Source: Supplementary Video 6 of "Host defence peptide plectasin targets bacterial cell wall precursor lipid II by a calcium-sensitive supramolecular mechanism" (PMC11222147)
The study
Plectasin is a fungal host defence peptide that blocks bacterial cell wall synthesis by targeting lipid II, a cell wall precursor in the bacterial membrane. The authors use solid-state NMR, high-speed atomic force microscopy (HS-AFM) and activity assays to study how it acts on membranes, and whether calcium ions and membrane composition matter.

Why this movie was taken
It is a zoomed-in view of the calcium-free condition; other movies have 1 mM calcium. There are no cells. A synthetic DOPC/DOPG bilayer with 1% lipid II (half of the main lipids are anionic) lies on mica in buffer, and plectasin is added to 1 µM. There is no fluorescent marker: HS-AFM maps surface height, and brighter orange normally means higher (no height scale is shown). Single panel, scale bar 50 nm. The printed clock runs from 0.0 to 100.8 s; whether 0 s is the moment of plectasin addition is unsure. The caption gives 5 frames per second, but about half the frames are duplicates.

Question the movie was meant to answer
At close range, what does the membrane surface look like after plectasin is added without calcium, and how does it change over time?

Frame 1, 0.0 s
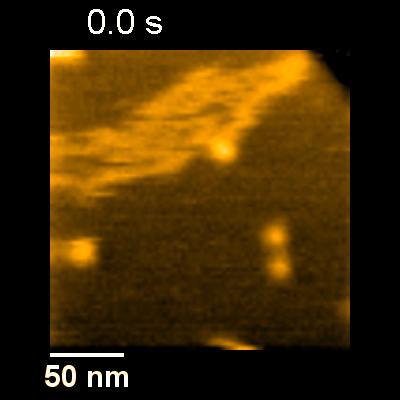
The system is a supported lipid bilayer whose fluid DOPC and anionic DOPG lipids carry 1% lipid II, the carrier that takes peptidoglycan building blocks across the bacterial membrane. Plectasin, a small folded peptide of about 40 residues, is known to grip the pyrophosphate and nearby headgroup of lipid II, withholding the precursor from the wall-building enzymes. Because lipid II and peptide can diffuse in the membrane plane, bound complexes can meet and associate into larger assemblies. The experiment asks whether this happens without calcium, which is known to bind an anionic patch on the peptide [PMC13139365] and could also bridge or screen acidic lipid.

The surface is already uneven at 0.0 s. Most of the bilayer is low and smooth, but a raised band some 35–60 nm wide crosses it, with a ragged, streaky interior, and a few isolated particles stand apart, including a pair about 20 nm apart. A single plectasin is only a few nanometres across, so even allowing for tip broadening these are probably clusters, perhaps peptide–lipid II assemblies. Height alone cannot exclude lipid debris or a pre-existing membrane feature. The streaks hint at loose, moving material, or at scan noise. The black corner may be a membrane gap or simply unscanned area.

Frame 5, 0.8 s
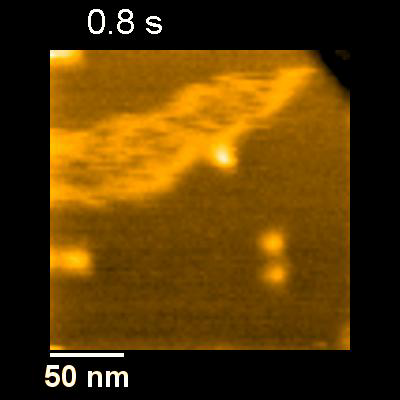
The raised band behaves as a loose, fluid assembly whose constituents rearrange within a fraction of a second. Its margins shift between successive scans, and low gaps about 10–20 nm across open inside it near 0.4 s and have largely filled by 0.8 s, yet it keeps its overall course with no clear net growth. The isolated particles keep their shape and the pair its spacing, apart from a small shared drift. Since they are imaged sharply in the same scans, general scan noise is a poor explanation for the streaks, and moving material becomes more likely.

Lipids in a fluid bilayer typically diffuse much farther than the band's width in 0.2 s, so a persistent band implies some cohesion or confinement. Weakly associated plectasin–lipid II complexes that keep separating and rejoining would fit. The particle at the band's edge may be an anchoring point. A soft lipid feature disturbed by the tip remains possible.

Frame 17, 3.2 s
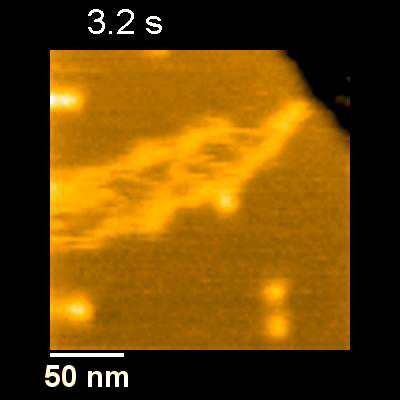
The assembly keeps remodelling without spreading. Its strands bend and part within each 0.4 s, and by 3.2 s the band is a loose mesh, with low gaps roughly 10–20 nm across between two raised margins. A ridge linking the edge particle to the dark corner recurs, though it kinks at 1.6 s. This fits a network of weak, reversible contacts, probably between plectasin–lipid II complexes, better than a rigid, ordered lattice. Similar gaps opened and filled earlier, so this is not yet net disassembly.

The edge particle loses its bright peak at 2.8 s and regains it only partly at 3.2 s, suggesting that material there is less firmly held than in the pair, whose spacing barely changes. A small tall object appears beside the band's end at 2.4–2.8 s and is gone at 3.2 s, perhaps a cluster that briefly landed.

The whole field jumps about 30 nm at 3.2 s, and the dark corner moves with it. The corner is therefore part of the sample, probably a bilayer gap, rather than unscanned area.

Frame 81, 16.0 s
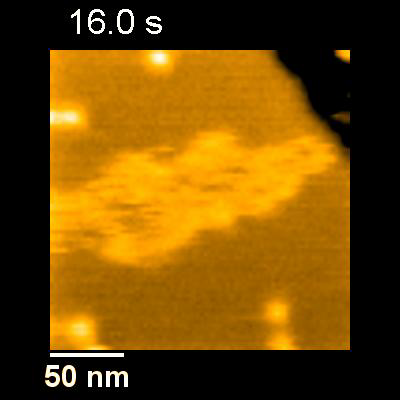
The assembly thickens from an open mesh into a more continuous patch while staying fluid. The broad gaps of 3.2 s narrow over several seconds, and by 13.8–16.0 s mostly slits remain. The patch also widens modestly, most clearly where the single ridge ran toward the bilayer gap. Its outline still reshapes, with lobes at 16.0 s that were absent at 13.8 s. Probably more plectasin–lipid II complexes have joined, by lateral diffusion or fresh binding, without locking into a rigid lattice. Faster motion blurred within each scan could also make gaps look filled.

The edge particle loses its peak by 9.6 s and its bump by 11.8 s, but a small bump stands at the same distance from the pair again at 13.6 s. The widening patch has therefore more likely covered it than displaced it, and whether it anchors the margin stays open. The pair and other isolated particles stay put. Faint streaks beyond the margin at 13.8 s, gone by 16.0 s, may be a mobile cluster. The patch's end shifts along the gap's rim without crossing it, as expected for membrane-bound material.

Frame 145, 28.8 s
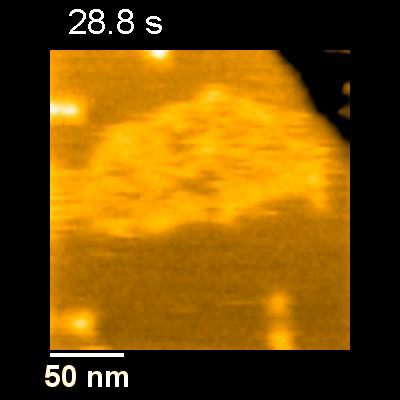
The assembly keeps growing while staying fluid: mid-patch its width rises from about 60–65 nm at 16.0 s to about 85–90 nm at 28.8 s. Growth comes in swings. The patch already reaches 70–80 nm at 18–20 s, slims to about 65 nm at 22.4 s, regains about 75 nm by 24.6 s, and after 26.6 s fills out toward the bilayer gap along the margin facing the upper isolated particles. The opposite margin retreats in places, so part of this is redistribution, and material may also enter from outside the field. Lateral capture of more plectasin–lipid II complexes, or fresh peptide binding, probably supplies the rest. Fine slits still open and close throughout, so growth has not brought visible order.

Small clusters also move over the bare membrane. One stands about 30 nm from the stable pair from 19.2 to 22.2 s and then vanishes, and faint objects appear elsewhere in the next scans. At 23.8 s a small particle settles beside the patch near the gap and stays put until the patch covers it by 28.8 s. Capture of such clusters, if they are peptide–lipid II, could feed the growth. The edge particle brightens at 17.0–17.4 s at its original distance from the pair, so it was covered rather than lost.

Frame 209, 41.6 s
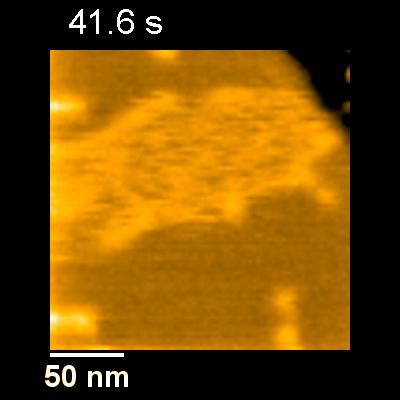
The assembly now redistributes more than it thickens. Mid-patch width stays near 90 nm, while the end away from the bilayer gap broadens and the other end spreads along the gap's rim, which still stops it. The margin near the gap fluctuates by tens of nanometres, drawing back to a slanted edge at 37.4 s and refilling by 39.4–41.6 s. Exchange of complexes with the surrounding membrane, or shuffling within the patch, could do this. A locked crystal would not.

Internal packing also fluctuates. Slits persist, and taller domains at 31.0 s are gone by 33.0 s, when a smoother rim encloses a mesh near the gap. The domains could be transient dense or stacked complexes, or a changed tip interaction.

The small particle that settled near the gap is uncovered again by 29.0 s, at the same distance from the pair, and stays put until the patch reaches it again by 41.6 s. The patch therefore moves over a stationary particle, perhaps a cluster that became fixed after landing.

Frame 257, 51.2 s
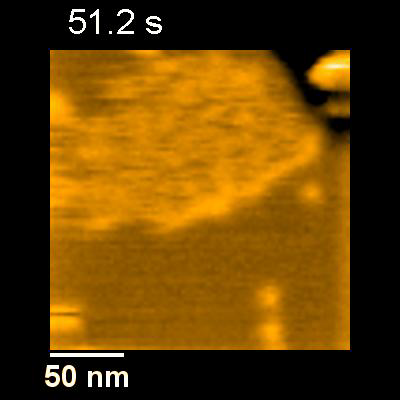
The assembly enters a renewed spreading phase. After drawing back beside the bilayer gap at 44.8 s and refilling by 46.4 s, it advances from 48.0 s toward the upper isolated particles. By 51.2 s it leaves the field there and spans at least 105 nm mid-patch, up from about 90 nm. The opposite margin holds or retreats slightly once a 12 nm field drift is allowed for, so growth is one-sided. Incoming plectasin–lipid II complexes probably add to internal redistribution, but with much of the patch out of view their shares cannot be separated.

The two margins differ: the advancing one is streaky, suggesting loosely held, mobile complexes, while the other straightens into a smoother ridge near the gap. Slits persist inside, with no visible lattice.

The small particle, joined to the patch until 48.0 s, stands alone from 49.6 s at an unchanged distance from the pair, strengthening the stationary-particle reading. Raised material inside the gap enlarges beyond what drift explains; its identity is unknown.

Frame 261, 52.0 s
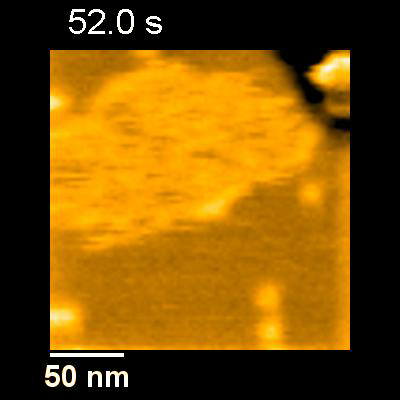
The assembly fluctuates at its edges rather than continuing to spread. The margin facing the upper isolated particles draws back at least 10 nm within 0.2 s, becoming a rounded front that stays in view to 52.0 s and exposes lower membrane beside the bilayer gap. Its departure from the field at 51.2 s was therefore partly a brief excursion. The patch still spans about 100–115 nm, so most of the earlier growth remains.

The opposite margin also reshapes: it moves outward about 10 nm away from the gap and withdraws slightly nearer it, while the pair and small particle stay put. Such quick, opposed shifts suggest complexes moving within a cohesive, fluid patch, or exchanging with the surrounding membrane. A tall bump on this margin keeps its place from 51.4 s, at the same distance from the pair as the edge particle of the opening seconds. It is probably that same particle, a cluster that has stayed fixed while the patch grew around it. Slits keep changing without visible order, and because the bare membrane brightens too, the brighter patch does not mean thickening.

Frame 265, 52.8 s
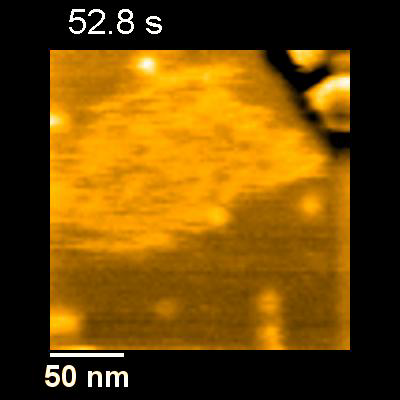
The assembly keeps fluctuating at its edges with no net growth, staying about 110 nm across mid-patch. Beside the bilayer gap, it reaches almost to the rim at 52.2–52.4 s, draws back at 52.6 s, and by 52.8 s leaves a strip of bare membrane roughly 20 nm wide. Its pointed tip still lies at the gap's end. The opposite margin moves independently: its part away from the gap withdraws about 15 nm at 52.2 s and returns by 52.4 s. Such fast, reversible shifts fit weakly bound plectasin–lipid II complexes shuffling within the patch or exchanging with the surrounding membrane.

The bump on that margin keeps its position relative to the small particle to within a few nanometres, supporting a less mobile cluster. A faint particle appears on open membrane at 52.6–52.8 s, perhaps a newly landed or diffusing cluster. The bright upper particle enters only because the field drifts up to 12 nm. Slits still change without visible order.

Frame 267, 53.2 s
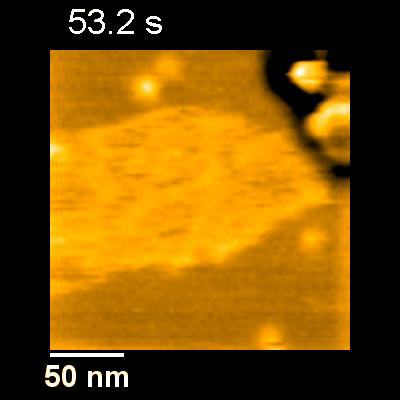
The assembly passes through a looser state and then packs into a more continuous, smoother-edged patch within about 0.4 s. At 53.0 s low gaps are widespread, including one 20–30 nm across beside the bilayer gap; by 53.2 s they have filled and only fine slits remain.

Its margins shift in opposite senses once a 15–23 nm field drift is allowed for. The front near the upper particles draws back roughly 10–15 nm, while the patch spreads around the particle at the field's far side and fills out by about 10 nm between the bump and its pointed tip. Mid-patch width stays near 105–110 nm, so redistribution of weakly bound plectasin–lipid II complexes probably dominates. Smoother edges could mean better-packed complexes, although changed tip tracking could contribute.

The bump survives as a bright spot in the straightened margin, consistent with a less mobile cluster. The faint particle smears at 53.0 s and is gone by 53.2 s, as expected if it diffused or detached.

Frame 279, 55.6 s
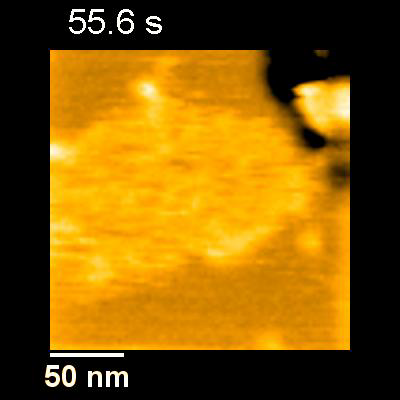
The assembly shifts sideways within the membrane, with little net growth. At 53.6 s its front draws back about 20 nm away from the bilayer gap while holding near the rim. By 54.0 s this reverses: the front reaches the bright upper particle and vacates a wedge of membrane beside the gap, which refills from 54.8 s. Mid-patch width fluctuates around 105–120 nm, so shuffling of weakly bound plectasin–lipid II complexes still probably dominates. The smooth, well-packed state of 53.2 s did not last, as slits and ragged margins returned by 53.6 s.

The upper particle stays put and the patch remains in contact with it until 55.6 s, suggesting a fixed cluster that may briefly hold the margin.

The bilayer gap is also changing: lower-lying membrane bridges its end by 54.4 s, isolating a small pit, and two tall bodies inside appear joined by 55.6 s. Lipid material may be partly resealing it. The bare membrane brightens too at 55.6 s, so the brighter patch does not show thickening.

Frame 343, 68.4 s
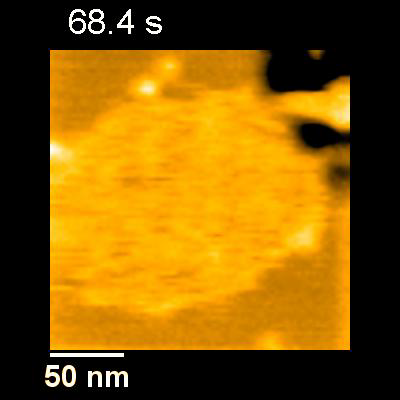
The assembly holds its size for most of this interval and then grows in one step. Mid-patch width stays near 110–120 nm until 68.0 s and reaches about 140 nm by 68.4 s, as the margin opposite the upper particles advances about 25 nm along most of its length while the other front roughly holds. Before that, this margin only flickers: it takes in the small stationary particle at 63.8 s, leaves it again, and holds it from about 66.0 s. The bump stays at the margin until the final step covers it. Both particles keep their places as the patch moves over them, so they are probably fixed clusters. Inflow of already assembled plectasin–lipid II material, or capture of preformed clusters, would explain so quick a step better than single complexes joining.

By 68.4 s the patch is more continuous, but its fine slits still change and no lattice is visible, so growth still has not required rigid order.

The bilayer gap is also remodelled: by 57.6 s the tall body inside has joined the rim, cutting a second pit off the main opening, while the pit isolated earlier becomes a shallower depression. This fits lipid partly resealing the gap. A second upper particle about 20 nm from the bright one, compact in some scans and streaked in others, shows steadily from 58.6 s, perhaps a loosely held cluster.

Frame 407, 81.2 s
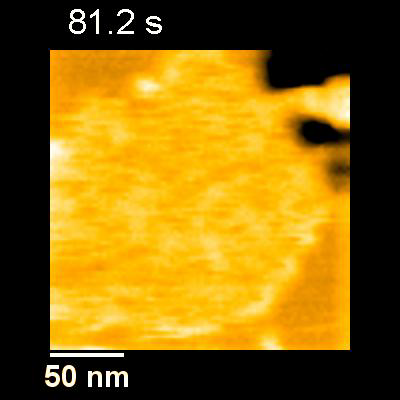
The assembly keeps growing and turns into a nearly gap-free sheet, widening mid-patch from about 140 to roughly 165–170 nm. The margin opposite the upper particles does most of this gradually, advancing about 15–20 nm toward the nearer member of the stable pair. The front beside the bilayer gap instead surges and withdraws from scan to scan: it is far forward at 72.0 and 72.6 s, back by 74.8 s, and forward again at 81.2 s, leaving the field and taking in the second upper particle. Net capture of plectasin–lipid II complexes on top of rapid edge exchange would explain both behaviours.

The bump now lies inside the patch as a persistent bright spot, and the small particle sits at the margin near the gap. Both keep their distances from the pair, so fixed clusters seem to sit within otherwise mobile material. A thin spur running out from the small particle comes and goes around 76–77 s and has gone by 81.2 s.

Slits become scarce and the interior mottled, perhaps from denser packing, but no lattice appears. The patch still stops at the gap's rim, and the gap's outline barely changes, so resealing appears to have stalled.

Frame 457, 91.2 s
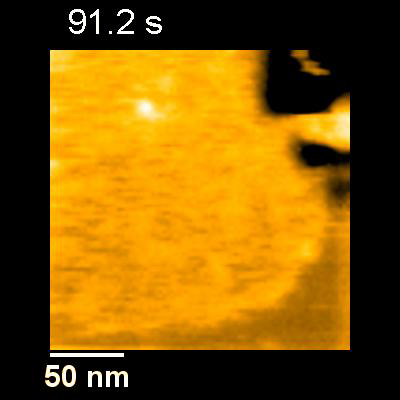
The assembly overruns the last bare membrane on its upper side within a single scan. The front stays near the bright upper particle through 86.6 s, leaving a bare corner some 50–60 nm across, and by 86.8 s that corner is covered and stays covered. Even after a later 17 nm drift brings more of that side into view, no bare membrane is exposed. The patch spans at least 200 nm mid-patch, up from about 170 nm. So sudden an advance suggests merger with a neighbouring assembly, as separate patches join in a wider calcium-free recording of the same study, or an influx of preformed clusters, rather than only single plectasin–lipid II complexes joining.

The opposite margin fluctuates, spreading across the bare wedge at 82.8 s and withdrawing by 84.6 s. By 91.2 s it has drawn back up to about 20 nm into a smooth arc, as line tension might shape a fluid domain. Redistribution therefore probably continues alongside growth.

Fine, shallow slits are widespread again at 91.2 s, so the sheet has not sealed or visibly crystallised, although image contrast also changed. The engulfed upper particle stays put. The main gap persists, and the depression beside the pit deepens in several scans between 86.6 and 89.2 s, then becomes shallower again, perhaps a flickering defect or varying tip access.

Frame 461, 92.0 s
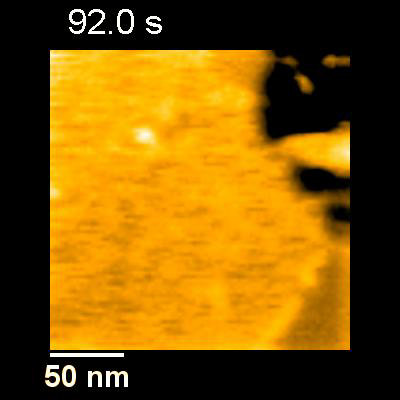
The assembly holds its size while its edges keep exchanging material, so the 86.8 s advance was a real gain in area but did not lock the sheet. The front is not fully closed against the bilayer gap. At 91.4 s it pulls back from the upper rim, leaving a slightly lower wedge up to about 20 nm wide that mostly refills by 91.6 s, though traces remain. This fits weakly bound plectasin–lipid II complexes rather than a rigid lattice.

The opposite margin mostly leaves view because the field drifts about 18 nm. Once that is allowed for, it holds near the small particle and advances about 10 nm farther along, straightening the earlier arc. The small particle and the engulfed upper particle stay fixed.

Slits thin out at 91.6 s and are widespread again by 92.0 s. The depression beside the small pit, which had become shallower, is deep again by 91.8 s, as if a bilayer defect keeps opening and closing there or the tip reaches it to varying depth. The gap region is therefore not simply resealing.

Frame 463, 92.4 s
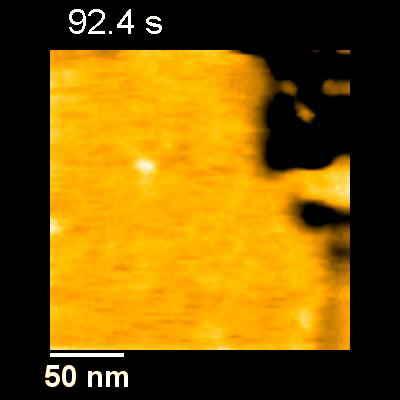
The assembly packs more tightly and pushes its edge outward, another swing in a sheet that is still fluid. The slits that were widespread at 92.0 s thin out in the following scans, and by 92.4 s only fine, scattered ones remain. No lattice appears, and similar closures have reversed before, so this is not yet locking.

Once a field drift of 20–25 nm is allowed for, the margin opposite the upper particles holds near the pit but advances roughly 10–15 nm beyond the small particle. That particle, almost in place, now lies inside the patch, again as expected if mobile plectasin–lipid II complexes flow around a fixed cluster. A slightly lower strip still lines the gap's upper rim.

The second upper particle, about 20 nm from the bright one and engulfed with it, shows sharply at 92.2 s and is hidden at 92.4 s, so moving material around it or the tip makes it visible only at times. The depression beside the pit becomes shallower, so its deepening at 91.8 s was probably partial and reversible, or depended on the tip.

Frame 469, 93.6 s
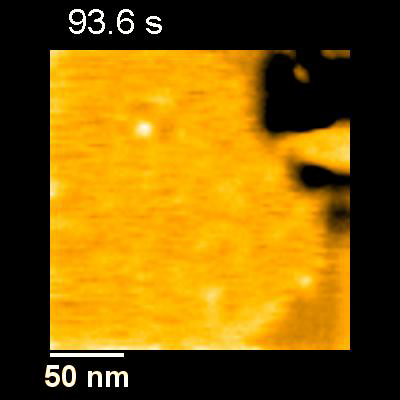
The assembly loosens and partly closes up again, while its outer margin retracts. Once a field drift of about 25 nm is allowed for, the margin just beyond the small particle lies roughly 20 nm farther in than at 92.4 s. Most of the retreat is evident by 93.2 s, so the earlier advance was another reversible excursion. The small particle now marks a corner of the margin, perhaps because this fixed cluster pins it, and from there a smooth, slightly raised rim curves away, as cohesion at a fluid edge could produce.

Lower membrane opens beside the gap's upper rim at 92.8–93.0 s, and low patches spread around the engulfed bright particle by 93.2–93.4 s. By 93.6 s mostly fine slits remain, although drift hides part of the rim. Weakly bound plectasin–lipid II complexes separating and repacking would explain this.

The second upper particle shows again at 92.6–92.8 s and faintly at 93.6 s, still about 20 nm from its bright neighbour, as a fixed cluster seen intermittently through the moving sheet would.

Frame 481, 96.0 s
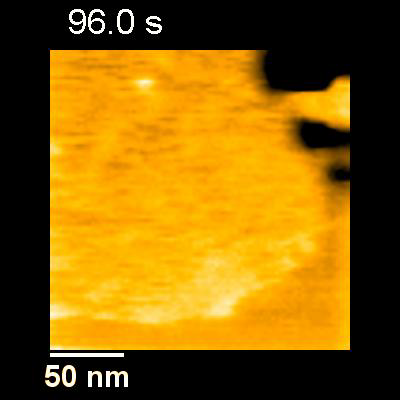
The assembly keeps its size and fluidity while its outer edge shifts locally. Once a field drift of about 30 nm is allowed for, the margin next to the small particle is nearly where it was at 93.6 s. In between, it draws in roughly 10 nm just beyond the small particle at 95.2 s, leaving that particle jutting out, and largely refills by 95.6 s, as expected if mobile plectasin–lipid II complexes move around a fixed cluster. Farther from the gap, the margin probably advances 10–15 nm by 96.0 s, though it had lain near the scan limit.

Slits become widespread at 94.8 s, then thin out. By 96.0 s they persist mainly around the engulfed upper particle, so packing varies from place to place, still without a visible lattice. A zone behind the margin looks taller at 94.2–94.4 s and more broadly at 96.0 s, perhaps denser or stacked complexes, but at 96.0 s the adjacent bare membrane brightens too, so image levelling could contribute. The gap and pit persist.

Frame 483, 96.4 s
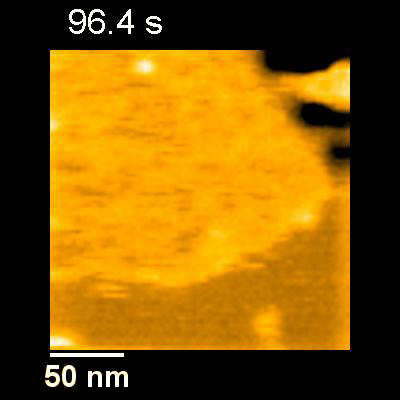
The assembly loosens again and its outer edge draws in locally, with no sign of a second, stable layer. The tall zone behind the margin at 96.0 s shrinks to a thin rim by 96.2 s and is nearly gone by 96.4 s. Any stacked or denser packing there was therefore short-lived, and dimming of the bare membrane suggests image levelling exaggerated it. Once a field drift of about 11–20 nm is allowed for, the bulge beyond the small particle retreats roughly 10 nm, while that particle keeps its place in the margin and the edge farther away holds.

Slits spread through the interior at 96.2 s and partly remain. Short streaks lie just outside the margin at 96.4 s, probably weakly bound plectasin–lipid II complexes leaving or rejoining the patch. The drift brings the nearer member of the stable pair back into view on the bare membrane, compact at first, then elongated and dimmer, probably distorted near the scan edge. The gap and pit persist.

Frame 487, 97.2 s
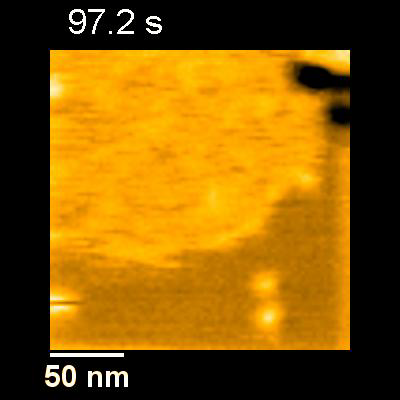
The assembly pushes its outer edge forward again without a matching loss of internal fluidity. Once a field drift of about 25 nm is allowed for, the margin farthest from the small particle advances roughly 10 nm, with most of that step by 96.6 s, some fluctuation at 96.8 s, and a similar position held at 97.0–97.2 s. The streaks that lay outside the margin are gone by 96.6 s as the patch covers that area, so those mobile plectasin–lipid II complexes were probably recaptured. Next to the small particle, the edge instead draws in a few nanometres and leaves this apparently fixed cluster jutting out, so redistribution could account for much of the advance.

Fine slits keep changing, with no visible lattice. Patch and bare membrane dim together at 96.8–97.0 s, so this is not thinning.

The drift brings both members of the stable pair into view, still about 22 nm apart and at their original distance from the small particle, so these clusters have stayed fixed throughout.

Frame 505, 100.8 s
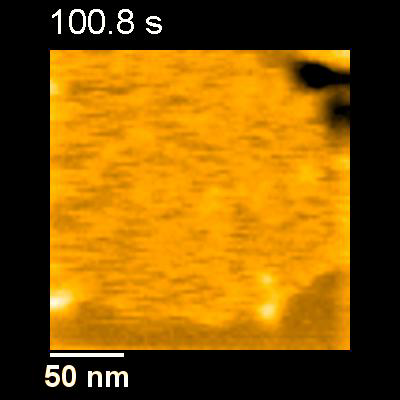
The assembly makes its largest advance yet on the side facing the stable pair, and ends the movie still fluid. With only 3–4 nm of field drift, its outer margin moves about 40 nm farther out in 3.6 s. The advance is stepwise: a tongue extends around the pair by 98.2–98.4 s, has withdrawn by 99.0 s as the patch reaches the far-side particle instead, then surrounds much of the pair by 99.6 s. Beyond the small particle, the margin then surges and leaves the field by 100.8 s, leaving only small areas of bare membrane in view.

The pair and small particle barely move as the patch flows around them, supporting fixed clusters amid mobile material. Slits vary from scan to scan but become more numerous in several scans during the spread, especially at 100.8 s, so looser packing may supply some of the new area, with newly joined plectasin–lipid II complexes or inflow from outside the field supplying the rest.

Over the whole movie, a narrow band thus becomes a nearly field-filling sheet without calcium, with no visible lattice or locked edge. Whether calcium changes this needs the companion movies.

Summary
Plectasin grips the headgroup of lipid II, and bound complexes can diffuse and meet within the bilayer. The movie shows a raised assembly, probably of plectasin–lipid II complexes, growing across a calcium-free membrane while staying fluid. At 0.0 s it is a streaky band 35–60 nm wide, an open mesh at 3.2 s. It then fills in and widens to about 90 nm by 28.8 s and 105–120 nm by 55.6 s. After a pause it steps to about 140 nm at 68.0–68.4 s and reaches 165–170 nm by 81.2 s. An abrupt advance between 86.6 and 86.8 s covers the last bare membrane on one side, and another after 97.2 s leaves a nearly field-filling sheet by 100.8 s. Throughout, margins advance and retreat by 10–20 nm within fractions of a second, and the internal texture is largely redrawn from one 0.2 s scan to the next while fixed particles look the same. Weak, reversible contacts fed by lateral capture or fresh binding would explain this, but height alone does not identify the material.

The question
The movie answers the question partly. At close range, the surface carries a raised patch with irregular slits and mobile margins, among a few stationary particles. Over 100 s the patch grows unevenly from a band (0.0 s) through a broad patch (41.6 s, 55.6 s) to a nearly continuous sheet (92.4 s, 100.8 s). Slits come and go to the end, and no stable, ordered lattice appears at this resolution. Assembly therefore proceeds without added calcium, if the raised material is plectasin–lipid II. This agrees with later work describing a large but disordered plectasin carpet at low calcium and higher order at high calcium [PMC13139365]. In the study's side-by-side movie, the calcium-free surface is likewise rough and changing, while the calcium surface is flat. This movie lacks a clear pre-addition view and a lipid II-free control, and drift and contrast changes limit measurement.

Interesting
1. Growth comes in bursts, at 68.0–68.4 s, 86.6–86.8 s and after 97.2 s. Merging with neighbouring assemblies or arrival of preformed clusters could cause this: patches merge in the wider calcium-free movie, and small clusters hop over bare membrane here at 19–24 s. Confidence in the bursts is high, in the cause low. Fast wider-field HS-AFM with varied plectasin and lipid II doses would test it.

2. Several particles keep their places while the patch flows around them. The particle at the band's edge at 0.0 s is the bump at 52 s and lies well inside the sheet by 81.2 s; a small particle that landed at 23.8 s and the stable pair also stay fixed to 100.8 s. They could be clusters anchored to mica or embedded in the bilayer, and might pin margins. Confidence is high that they are stationary, low that they pin. Imaging before addition, without lipid II, and on cushioned bilayers would help.

3. The patch follows the bilayer gap's rim without visibly crossing the gap, while the gap itself changes: a bridge isolates its end by 54.4 s, a tall body cuts off a second pit by 57.6 s, and the first pit becomes shallow, then deepens again in some scans from 86.6 s. In the wider calcium-free movie, gap rims sprout lobes and gaps partly fill as the sheet reaches them, so the assembly may remodel the membrane. Confidence is moderate that it needs lipid and low that it causes the gap changes, since tip and drift contribute. Peptide-free controls at varied imaging force and vesicle leakage assays would test it.

